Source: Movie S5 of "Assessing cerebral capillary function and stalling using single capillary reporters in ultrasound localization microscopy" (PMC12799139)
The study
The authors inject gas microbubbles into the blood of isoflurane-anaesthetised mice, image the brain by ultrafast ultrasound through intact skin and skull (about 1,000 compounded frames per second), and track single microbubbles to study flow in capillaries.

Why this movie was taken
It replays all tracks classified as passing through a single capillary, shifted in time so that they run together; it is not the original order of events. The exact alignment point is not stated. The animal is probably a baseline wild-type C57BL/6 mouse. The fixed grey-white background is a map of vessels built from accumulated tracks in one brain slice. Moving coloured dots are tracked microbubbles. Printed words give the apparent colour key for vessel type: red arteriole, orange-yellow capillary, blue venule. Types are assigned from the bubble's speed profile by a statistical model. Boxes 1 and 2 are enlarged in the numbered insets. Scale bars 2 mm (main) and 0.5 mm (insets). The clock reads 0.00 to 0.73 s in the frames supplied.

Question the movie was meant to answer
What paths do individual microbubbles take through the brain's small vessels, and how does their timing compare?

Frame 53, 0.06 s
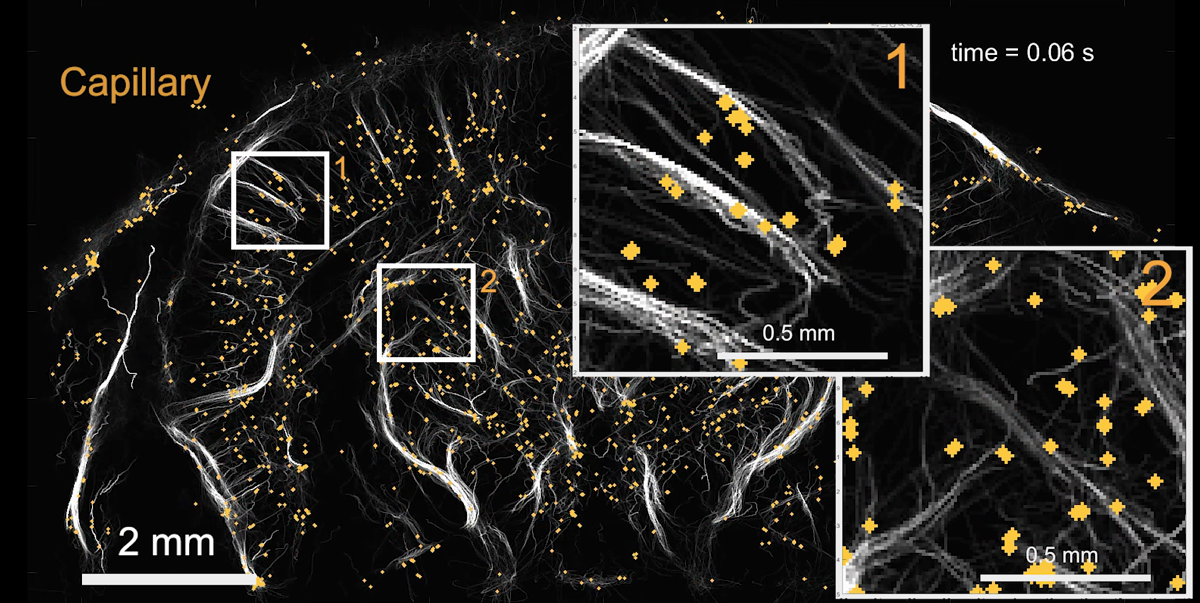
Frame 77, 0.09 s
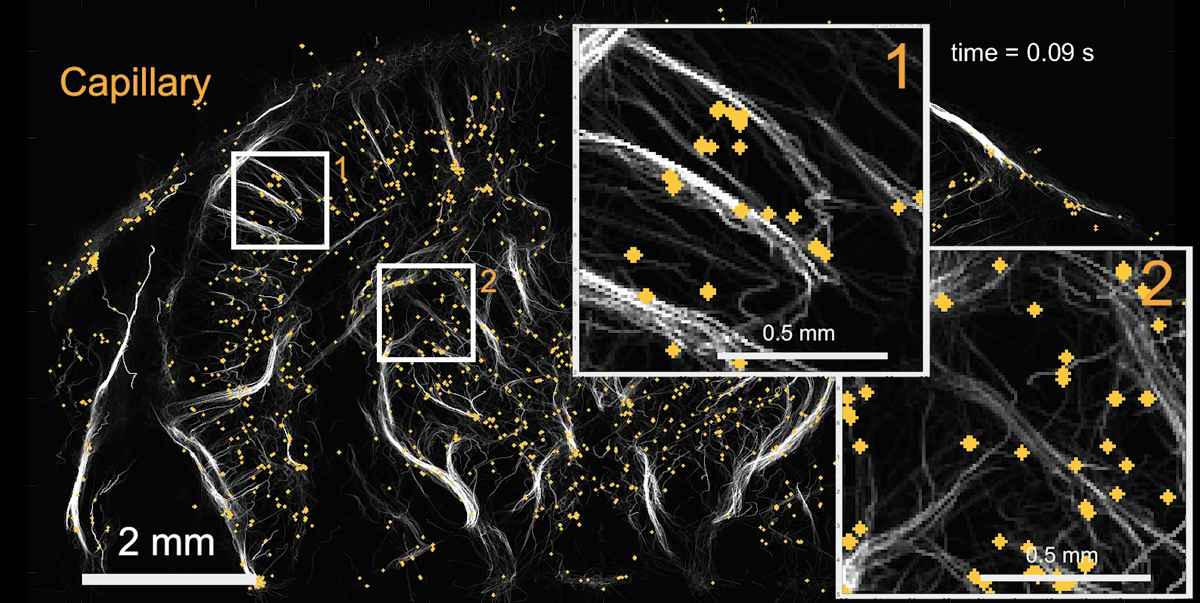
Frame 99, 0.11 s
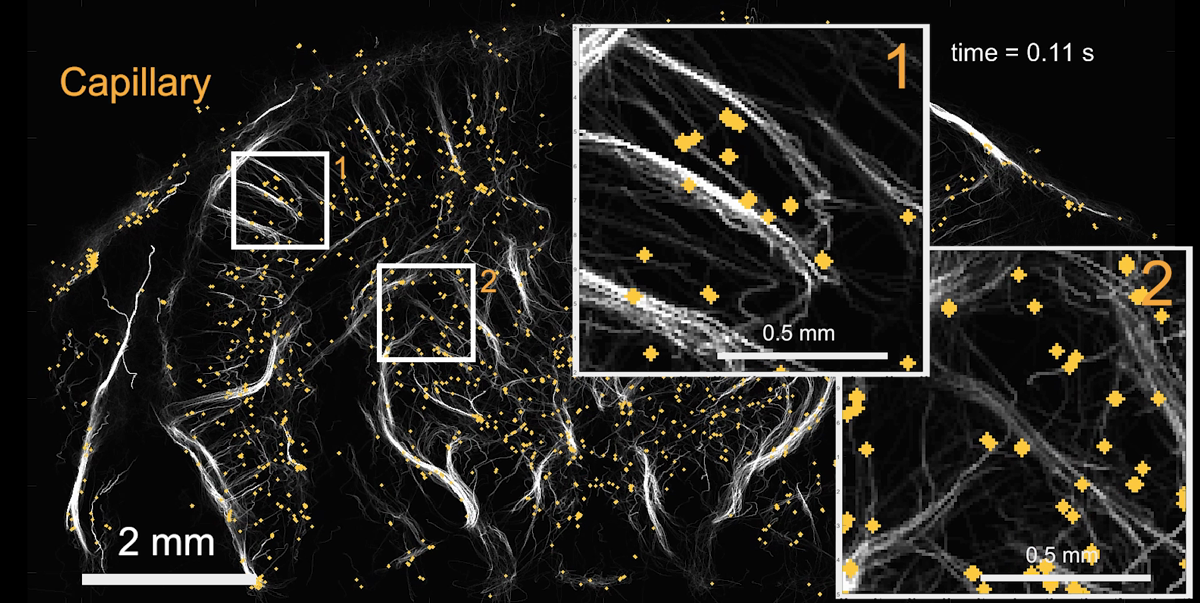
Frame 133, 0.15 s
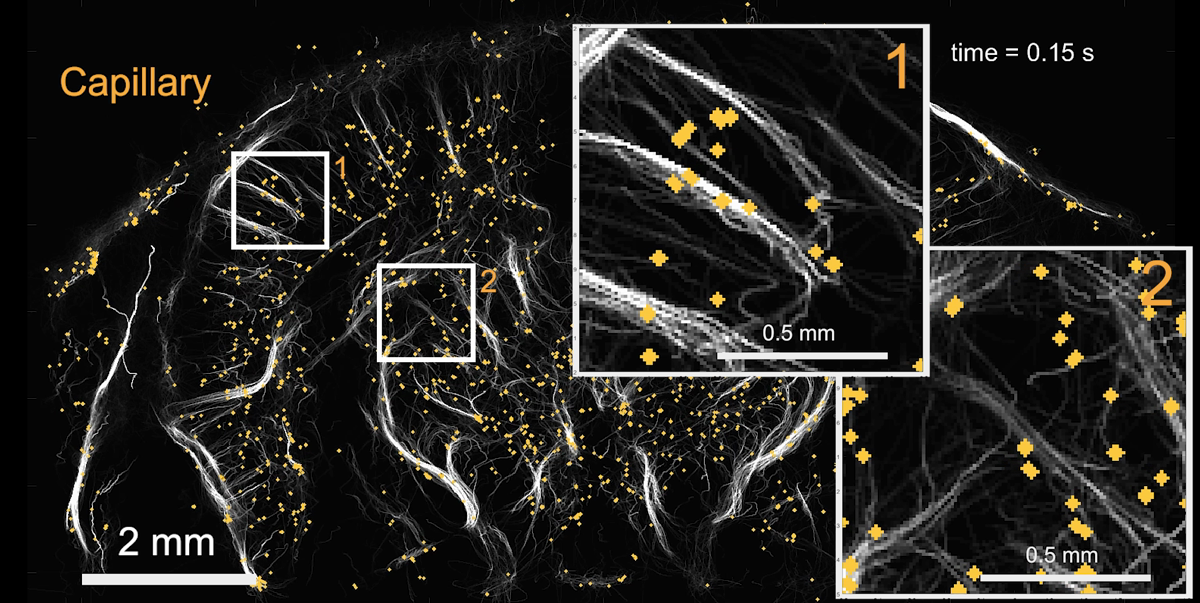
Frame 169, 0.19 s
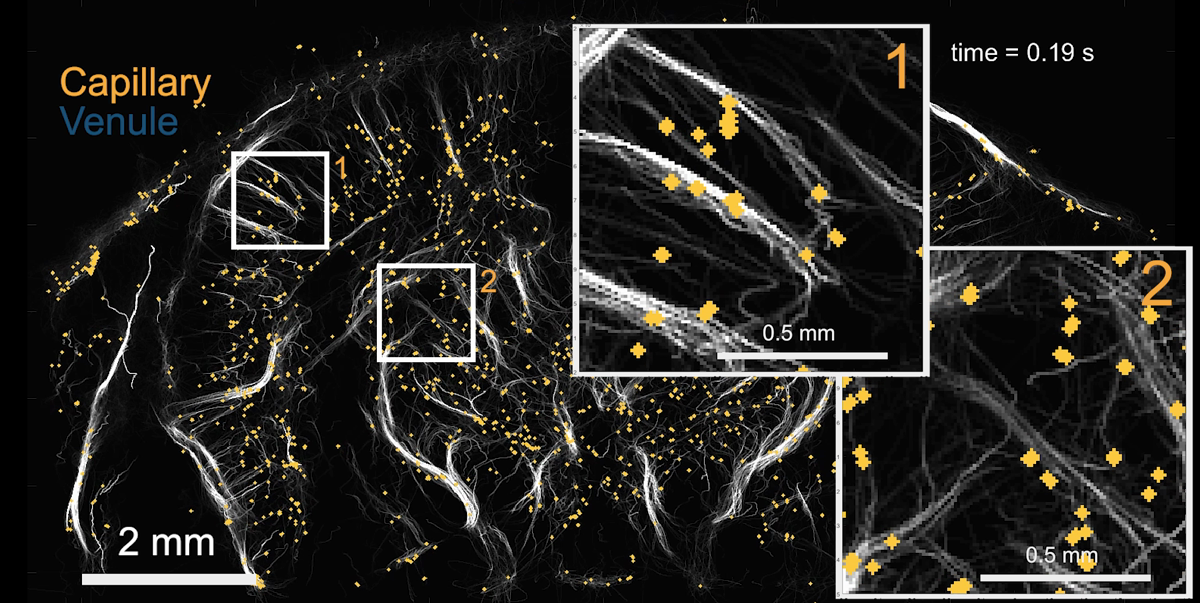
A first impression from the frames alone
Two successive capillary passages appear to pause at the same place and then follow the same curved route on nearly the same schedule. Seen: at the capillary switch a marker, probably several superimposed tracks, sits at the lateral root of the fan. It barely advances until about frame 133, then moves dorsomedially about 0.2-0.25 mm and reaches the dorsal inset edge by about frames 265-283. By about frame 227 a second capillary-class bubble, which seems to have come from the same lateral side, occupies the same root. It stays there until about frame 301, then follows the same curve and reaches the same edge at about frame 434. Both hold for roughly 0.09-0.1 s, run for roughly 0.15-0.17 s and move faster near the end. The lag is about 0.17-0.18 s and shortens slightly. The notes miss this repeat. Inference: if these are independent bubbles, a fixed feature of the vessel (narrow segment, branch point, pericyte-covered section or through-slice bend) sets both delay and speed, and transit in that capillary is reproducible. The alternative is one bubble or near-duplicate track replayed twice because the model assigned two capillary-entry times. That would matter too, because it would show that entry assignment shifts capillary time by more than 0.1 s. Links between sampled frames are inferred.

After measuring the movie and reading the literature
Repeated capillary passage is probably one bubble replayed
What looks like two bubbles pausing and then taking the same brain capillary one after the other is most likely one bubble's recorded path shown twice, about 0.18 seconds apart, because it seems to belong to two stitched tracks with different start points.

The test that would settle this, raw acquisition times or track identities, cannot be run from the movie. What follows rests on one site.

The first reader saw two capillary-class markers pause at the same place in Box 2 and follow the same curve on nearly the same schedule. The pixels confirm this. A merged blob, at least two or three overlapping markers, reaches the root of the fan at frames 49-51, hovers until about 135 and leaves near 265-285. A single marker enters at frame 199, earlier than stated, hovers until about 295 and leaves near 430-443.

Is this capillary physiology? Two bubbles in one vessel should share a route and perhaps a speed, but not a millisecond schedule. At a lag of 165 frames, about 0.18 s, the second marker lies within half a cell (about 5 um) of one continuously followed member of the blob in 82% of 108 frames; at 159 and 169 this is 53% and 37%. Fine movement, with the smooth path removed, correlates 0.75 at that lag and at most 0.12 at lags ten or more frames away. Of 26 tests in the inset, only this marker repeats at that lag, so stretches of video were not replayed. The lag does not shorten.

Some results go the other way. The match is absent before frame 213, where the approaches differ, as two bubbles would also show. The blob's other members share part of the fine movement, 0.67 at lag 155. They may be copies too, or the vessel's shape may impose some of it, so they are not a clean control. I lowered the likelihood to about 0.88.

All markers turn yellow together, so tracks are aligned at assigned capillary entry. The simplest account is that one downstream path belongs to two assembled tracks with different entries. The Methods say thinning can split one bubble into several tracks, later joined within one wavelength and 100 ms. That pairing caused this duplicate is untested.

Other lagged matches exist: 4 of 15 tracklets in inset 2, 0 of 8 in inset 1, 15 of 800 in the main view, against 0, 0 and 1 with reversed time. Several main-view hits are weak or counted twice. The paper calls two bubbles in one capillary vanishingly unlikely, while Fig. S6 reads coinciding paths as preferential channels and Fig. S2 shows more tracks after pairing; none of this proves duplication there.

There is therefore no evidence here for a fixed vessel feature or reproducible transit. The finding is probably a processing artefact.

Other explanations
1) Two independent bubbles paced by a fixed feature of the vessel (first reader's favoured reading): about 0.08. For: same route, hold and run; different approaches; blob companions also follow the fine movement (r 0.67 at lag 155), so some of it may be vessel shape. Against: the schedule fits to about 2 ms over 0.24 s; the authors call two distinct bubbles in one capillary 'vanishingly small' in probability. The companions may themselves be copies, so they are not a clean control for independent bubbles.
2) Rendering fault or repeated video frames: about 0.01. Against: 1 of 26 tests repeats at this lag; other candidates have other lags.
3) Within the best explanation, two near-identical detections (e.g. overlapping data blocks) rather than a shared fragment: about 0.2 of it. For: the blob holds co-travelling near-copies. Against: different approaches.
4) A real 'pause' at a constriction: cannot tell. If the passages are copies, the hold is one event; a through-slice bend, weak signal or bridged tracking gap would look the same.

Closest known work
Nearest opened: PMC12799139 (source) states that one bubble can be cut into several tracks, which are then connected; and PMC11261989 (preprint of the same work, opened by passage) describes two pairing steps and says low-frame-rate data are 'prone to false pairing'. Same: fragmentation and wrong joins are known risks. Different: neither, in the passages read, reports one path recurring in two capillary-class tracks with shifted entry. What is left as new is one likely example of that.
Not opened, search abstracts only: PMC7615377, PMC12136335 (tracking accuracy); PMC10495839, PMC12340613 (two-photon stalls, no link to the repeat).

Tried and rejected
Shortening lag: rejected, one lag fits. Repeated video: rejected. Companions as a clean null: weakened by my own test, because they correlate 0.67 at lag 155. The 43% companion score was computed after removing members that matched at 165, which biases it at that lag. Tracing the second track upstream from frame 53: not achieved. Prevalence: inset 1 gave 0/8. Among the 14 main-view hits printed, 4 have reversed scores above 0.5 and so are weak, one pair is counted from both sides (lags 92 and -90), and one (lag 166, starting 418,278) lies in Box 2 and is probably this same marker. One inset-2 hit is a short, fast arteriole tracklet at lag -12.

